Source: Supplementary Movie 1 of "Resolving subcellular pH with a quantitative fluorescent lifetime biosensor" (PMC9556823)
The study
The authors use the fluorescent protein mApple, whose fluorescence lifetime depends on pH, as a sensor in living cultured cells. They fuse it to proteins that carry it to chosen compartments, such as endosomes and lysosomes, and read pH by confocal fluorescence lifetime imaging.

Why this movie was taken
It tests the time resolution of the method, before the drug experiments; no drug treatment is mentioned for it. It is a single narrow strip of a live-cell field. Brightness follows the mApple signal. Colour follows lifetime converted to pH by a calibrated colour mask: red is the near-neutral end of the scale and other colours mean more acidic; the exact colour key is not in the frames. The caption does not give the fusion protein (transferrin receptor or TMEM106b are the endosomal/lysosomal ones used) or the cell line (probably NIH-3T3 mouse fibroblasts). There are 55 frames, about 1.4 s apart (0.7 frame/s); the printed clock runs from 1.4 to 75.9 s. A scale bar is shown, but its length is not stated.

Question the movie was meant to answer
Can pH in individual compartments be followed over seconds, and what, if anything, changes in their colour or position?

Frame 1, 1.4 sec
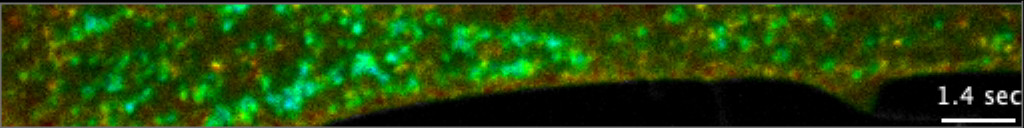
The cell is holding many membrane compartments at different internal pH values at once. The fusion protein carries mApple into what are probably endosomes and lysosomes, and its fluorescence lifetime reports the pH around it. In such organelles generally, the V-ATPase pumps protons inward against leak and counter-ion flow. Vesicles acidify as they mature from early endosomes (about pH 6 to 6.5) to lysosomes (about 4.5 to 5), while motors carry them along microtubules and they fuse and divide.

Here the brightest puncta read clearly more acidic than the dim signal between them, and many crowd together in one broad part of the cell. Fewer, smaller puncta occupy the narrower stretch along the cell border, some of them nearer neutral, as early or recycling endosomes would be. The diffuse signal and the cell margin also read toward neutral, which could be sensor at the plasma membrane or in the secretory pathway. In the close-up, one large patch spans several pH readings, so it is probably a cluster of unresolved vesicles; where they overlap, or where photons are few, the lifetime is blended or noisy.

With no drug mentioned, the test is whether individual compartments keep their pH over seconds as they move. One frame cannot show that yet.

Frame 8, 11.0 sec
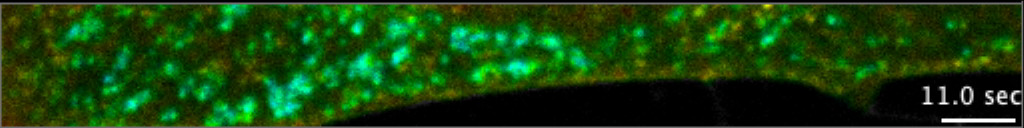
The cell's acidic compartments behave as two populations over these ten seconds. Most members of the large clusters, including the arc near the cell border, hold their places and stay acidic relative to their surroundings. They are probably late endosomes or lysosomes that are tethered or crowded, with proton pumping roughly balancing leak.

Smaller compartments in the sparser cytoplasm rearrange from frame to frame. In the close-up, an acidic spot becomes an elongated patch, which could be a vesicle moving, a tubule forming, or two neighbours overlapping. A nearer-neutral spot beside it appears only briefly, so it more likely passed through the focal plane than changed pH.

The clearest change is shared by the whole cell: clustered compartments, diffuse signal and cell margin all shift steadily away from the near-neutral end. The diffuse signal shifts most and fades by about a tenth, while the puncta keep their brightness. Unrelated compartments are unlikely to acidify together without a stimulus, so mApple photophysics or preferential bleaching of the near-neutral signal under repeated scanning is more plausible than proton pumping.

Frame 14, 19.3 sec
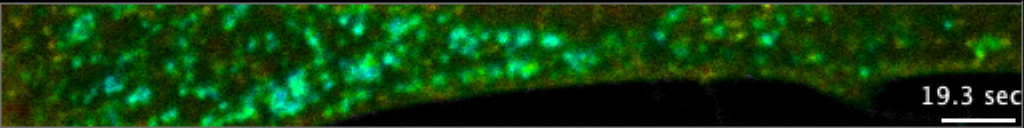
Near the thin cell margin, the peripheral compartments are rearranging within seconds while keeping a mildly acidic pH. A compact patch breaks into separate spots by about 15 s, and by 18 s these line up as an arc that then draws together. The arc could be a tubular sorting endosome bending and extending, or separate vesicles gathering along a curved track; at this resolution, touching and fusing look alike. Its middle stays more acidic than its ends, which could reflect different vesicles or blending with near-neutral signal from the margin. A more acidic neighbour shifts toward the patch and is then lost as a distinct spot, but the patch does not take on its pH, so fusion is not shown.

The large acidic clusters deeper in the cell mostly hold their places, with only small internal reshuffling. The shared shift toward acidic readings continues at a slower pace, in puncta and diffuse signal alike, and the diffuse signal keeps fading. A decaying, cell-wide drift of this kind fits mApple photophysics or bleaching under the laser better than compartments acidifying one by one.

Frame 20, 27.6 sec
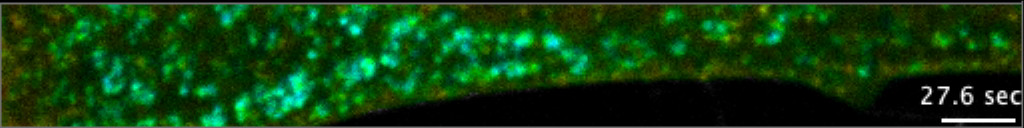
The large acidic cluster is being remodelled from within while its average pH holds, as expected if proton pumping and leak balance in each member. Its two main lobes sit close together, separate around a gap by about 22 to 23 s, and touch again by 27.6 s. Each stays strongly acidic, with only frame-to-frame flicker, so this is probably crowded late endosomes or lysosomes jostling, not proven fission and fusion. Smaller, less acidic compartments come up beside it and form a faint strand reaching the cluster at about 23 to 25 s. The strand is gone by 27.6 s with no lasting pH shift in the cluster, so it could be a brief contact, a tubule or passing vesicles.

Near the thin margin, the former arc scatters into separate spots from about 25 s, making a group of vesicles more likely than one persistent tubule, although a tubule could have divided. The spots look slightly more acidic than the patch, possibly because they blend less with near-neutral surroundings.

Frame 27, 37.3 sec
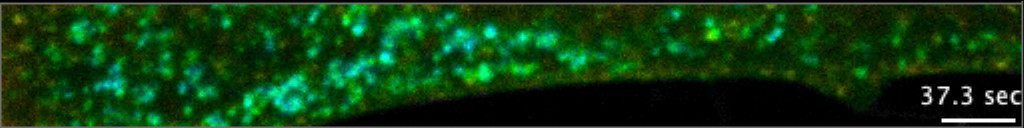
The cell carries a small acidic compartment across the gap between two larger acidic clusters. A weak spot in the gap becomes distinct by about 32 s, reads more acidic by 34.5 s, then is lost from the gap within one or two frames as the near side of the cluster further along the border fills in. A short pause followed by a quick displacement would suit motor-driven transport, but vesicles leaving and entering focus could look similar. Contact alone does not show fusion, and no lasting pH change follows in the cluster.

That second cluster also loosens. Its compact bright lobe, present until about 34 s, is drawn out by 37.3 s into a chain of spots. The total signal over the cluster is little changed and stays acidic, so its vesicles are probably spreading apart rather than losing protons. The main acidic cluster keeps its place.

An isolated compartment nearby stays put, reads less acidic at 34.5 s and recovers at 35.9 s, so single-frame shifts like this, including the mover's, are better treated as lifetime noise.

In the sparser cytoplasm, a nearer-neutral compartment persists beside a more acidic neighbour from about 30 s, supporting separately maintained pH, as sealed membranes with different pump–leak balances would allow.

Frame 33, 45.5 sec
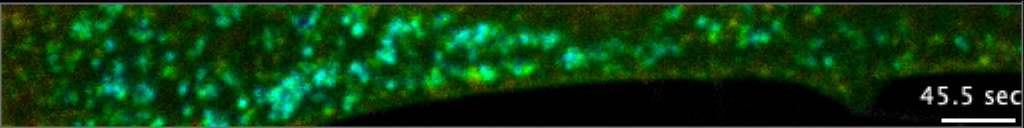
The cell splits one of its two large acidic clusters and brings part of it toward the other. At 38.6 s the second cluster, farther along the border, is a loose group on either side of a widening gap. The part nearer the main cluster forms a slanting bar by 40 s, gathers into a compact mass by 42.8–44.2 s and shifts steadily toward the main cluster. By 45.5 s a bright spot and a smaller partner can be told apart in it. Signal falls where the second cluster stood by about a quarter and rises by a similar amount in the gap, and both parts stay acidic. Late endosomes or lysosomes being drawn along together, probably by motors, would explain this; so would separate vesicles shifting in and out of focus. The regained separation argues against complete fusion.

The main cluster goes from a roughly rounded to an elongated form at 44–45 s and stays acidic, so rearrangement again brings no lasting pH change.

Close to the thin cell border, two neighbouring bodies stay put for all eight seconds. Each has a nearer-neutral side and a more acidic side. That persistence is more than lifetime flicker, and suggests separately maintained lumens lying side by side, perhaps earlier endosomes beside more mature ones.

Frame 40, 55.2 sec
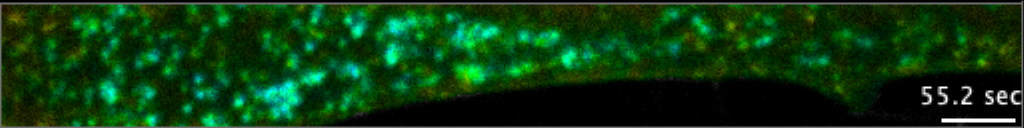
Near the thin cell border, two neighbouring compartments of different pH draw together without clearly losing their difference. A nearer-neutral body sits beside a more acidic partner, which reads most acidic at 48–51 s. From 52.4 s the partner returns to about the reading it had at 38–47 s, additional lobes appear alongside at 53.8 s, and by 55.2 s the group is one compact mass of largely intermediate pH, with a nearer-neutral edge still present.

Because the partner only falls back to its earlier level, the shift is not good evidence of proton loss or mixing of contents. Overlapping vesicles with blended lifetimes, or another vesicle arriving beside the pair, would explain the intermediate middle. The group grows by about a tenth as the lobes appear, which suits arrival or overlap. Fusion is possible, but the residual edge and the lobed stage argue against complete merging.

Deeper in the cell, the second acidic cluster keeps losing its members and is down to about half its earlier signal, although what is left stays acidic. The main cluster becomes more compact at 48.3 s and later extends a chain of spots from one side. It stays acidic, so its members appear to regroup without losing their proton gradients.

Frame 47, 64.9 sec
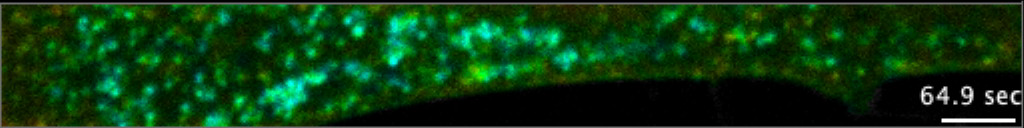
The large acidic cluster near the cell border repacks again without losing its acidity, as members with sustained proton pumping would. Its lobes separate partly at 56.6 s, close up around 62 s, and by 64.9 s form a slanting bar reaching toward the neighbouring compartment. A less acidic patch sits in one lobe at 56.6–58 s, the other at 59.3 s, and the middle at 62.1 s, then fades. Moving or overlapping vesicles could cause this, but so could lifetime noise, so it is not evidence of proton loss.

Just outside the cluster, a dim, nearer-neutral compartment recurs in almost the same place and never takes on the cluster's pH. It is probably a separate, less mature endosome, although its weak signal makes its pH uncertain.

Farther along the border, a less acidic mass keeps a nearer-neutral edge, clearest at 63.5 s, beside a more acidic row. If this is the group that drew together earlier, the lasting difference favours clustering or overlap over complete mixing.

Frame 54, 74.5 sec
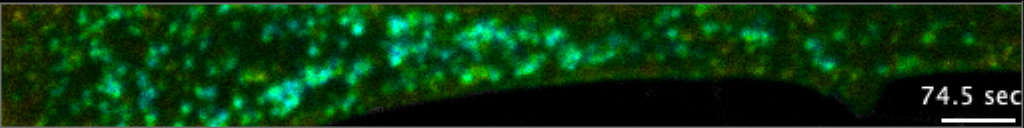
The cell keeps a nearer-neutral compartment close to the large acidic cluster for nearly ten seconds without the two sharing pH. This dim body stays almost in place, flickers in strength, and by 74.5 s is brighter and drawn out sideways, still far less acidic than the cluster. It could be an early endosome extending a tubule or a second vesicle arriving. Its persistence points to a separate lumen with its own pump–leak balance.

The cluster's bright neighbour parts from it by 66.2 s and stays acidic. Above them, a small acidic compartment spreads, weakens and is lost by 73.1 s, when another spot appears beside the neighbour for about one frame. Fast transport could link these two, but so could vesicles crossing focus.

At the thin border, the two-toned group turns over: until about 69 s its nearer-neutral part lies on the side facing the large cluster, and from about 72 s on the opposite side, with a more acidic spot in its former place. Vesicles shifting past one another or being replaced would do this, and mixed contents would not.

Near the notch in the cell border, a short acidic chain becomes distinct by about 67 s and persists, so acidic compartments also occupy the periphery. No cell-wide pH trend develops over these seconds.

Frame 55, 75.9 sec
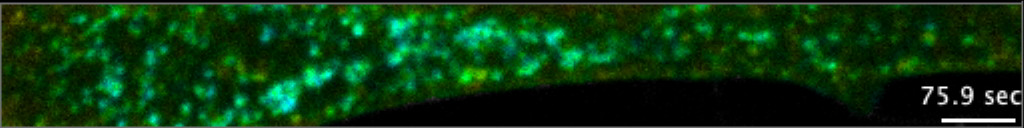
The cell's small, scattered compartments keep turning over within a single 1.4-second step, while the main acidic cluster holds both place and pH. In the sparse cytoplasm beside it, one acidic spot is lost and others stay near their positions. One of these now reads less acidic around a small acidic core, and a nearer-neutral spot appears next to it. Vesicles moving through focus or overlapping would explain this; with few photons per spot, so would lifetime noise.

Near the thin cell border, a compartment brightens and reads nearer neutral. It could be proton loss or a less acidic vesicle arriving, but the movie ends here, so persistence cannot be checked.

Across the movie, sustained pH differences between neighbours can be followed over seconds, at least for bright, stationary compartments. Absolute readings drifted toward acidic everywhere, mostly in the first 20–25 s, so only local differences are safe to interpret. Against that shared drift, position and packing change much more than pH: the main cluster persisted, while the second cluster broke up and part of it moved beside the main one without losing acidity. No fusion or compartment-specific pH change is established.

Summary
The cell keeps many membrane compartments at different pH values, which mApple reports from inside them through its lifetime. In such organelles generally, V-ATPase proton pumping balances leak, and motors move the vesicles. The acidic puncta are probably late endosomes or lysosomes, and the less acidic ones earlier endosomes.

The main acidic cluster near the cell border is recognisable from 1.4 to 75.9 s and stays acidic while its members repack (lobes separate at about 22–23 s and rejoin by 27.6 s). A second acidic cluster does not last: it loosens by 37 s, part of it moves toward the main cluster and lies beside it by about 50 s, and its original site ends with less than half its early signal. Peripheral spots form an arc at about 18 s and scatter from 25 s. A two-toned group at the border keeps a nearer-neutral part beside a more acidic one from about 36 s, and the two sides swap at about 70–72 s.

Puncta and diffuse signal drift together toward acidic readings, fast at first and then levelling off. The puncta settle by about 25 s, and the diffuse signal drifts on more slowly while losing about a third of its brightness. Bleaching or mApple photophysics is more likely than true acidification.

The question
Partly. Bright, fairly stationary compartments can be followed over seconds: the main acidic cluster throughout, and the border group from about 36 s. What changes most clearly is position and packing, within one or two 1.4-s steps for small vesicles and over about 15 s for the cluster that breaks up. Relative pH differences between neighbours persist, but absolute readings shift across the field. On the colour scale printed in the study's drug movies, if it applies here, the shift is about 0.2–0.3 pH unit for the bright puncta and 0.5 for the diffuse signal, so early absolute values should not be compared with late ones. Small or dim vesicles cannot be followed reliably, because movement through focus, overlap and few photons mimic pH change. The apparent blending at the border at 52–55 s only returns the acidic partner to its earlier reading. No compartment-specific pH change or fusion is established.

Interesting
First, a nearer-neutral compartment at the border stays beside acidic ones for about 30 s before the group rearranges. It could be an early endosome, or a lysosome with weak pumping or high leak. In other cells, peripheral lysosomes are less acidic than perinuclear ones (PMC12864862). The difference is fairly certain, its identity is not. Co-label Rab5, Rab7 and LAMP1, then add bafilomycin.

Second, one acidic cluster holds its place for 75 s while another splits and sends part of itself toward the first, and neither loses its acidity. Tethering to the ER, which restrains endolysosomes in other cells (PMC8316374), or simple crowding could hold one, and motors could pull the other apart. I am fairly sure of the contrast and unsure of the cause, and focus loss may contribute. Track vesicles in fast 3D, with nocodazole and an ER marker.

Third, the drift is larger and slower in the diffuse signal than in the puncta, and the diffuse signal also fades more. This suggests loss of a near-neutral signal or light-induced change in mApple; real acidification is not excluded. I am sure of the shift and favour an imaging cause. Vary laser dose, and repeat in cells clamped at known pH with nigericin and high potassium.

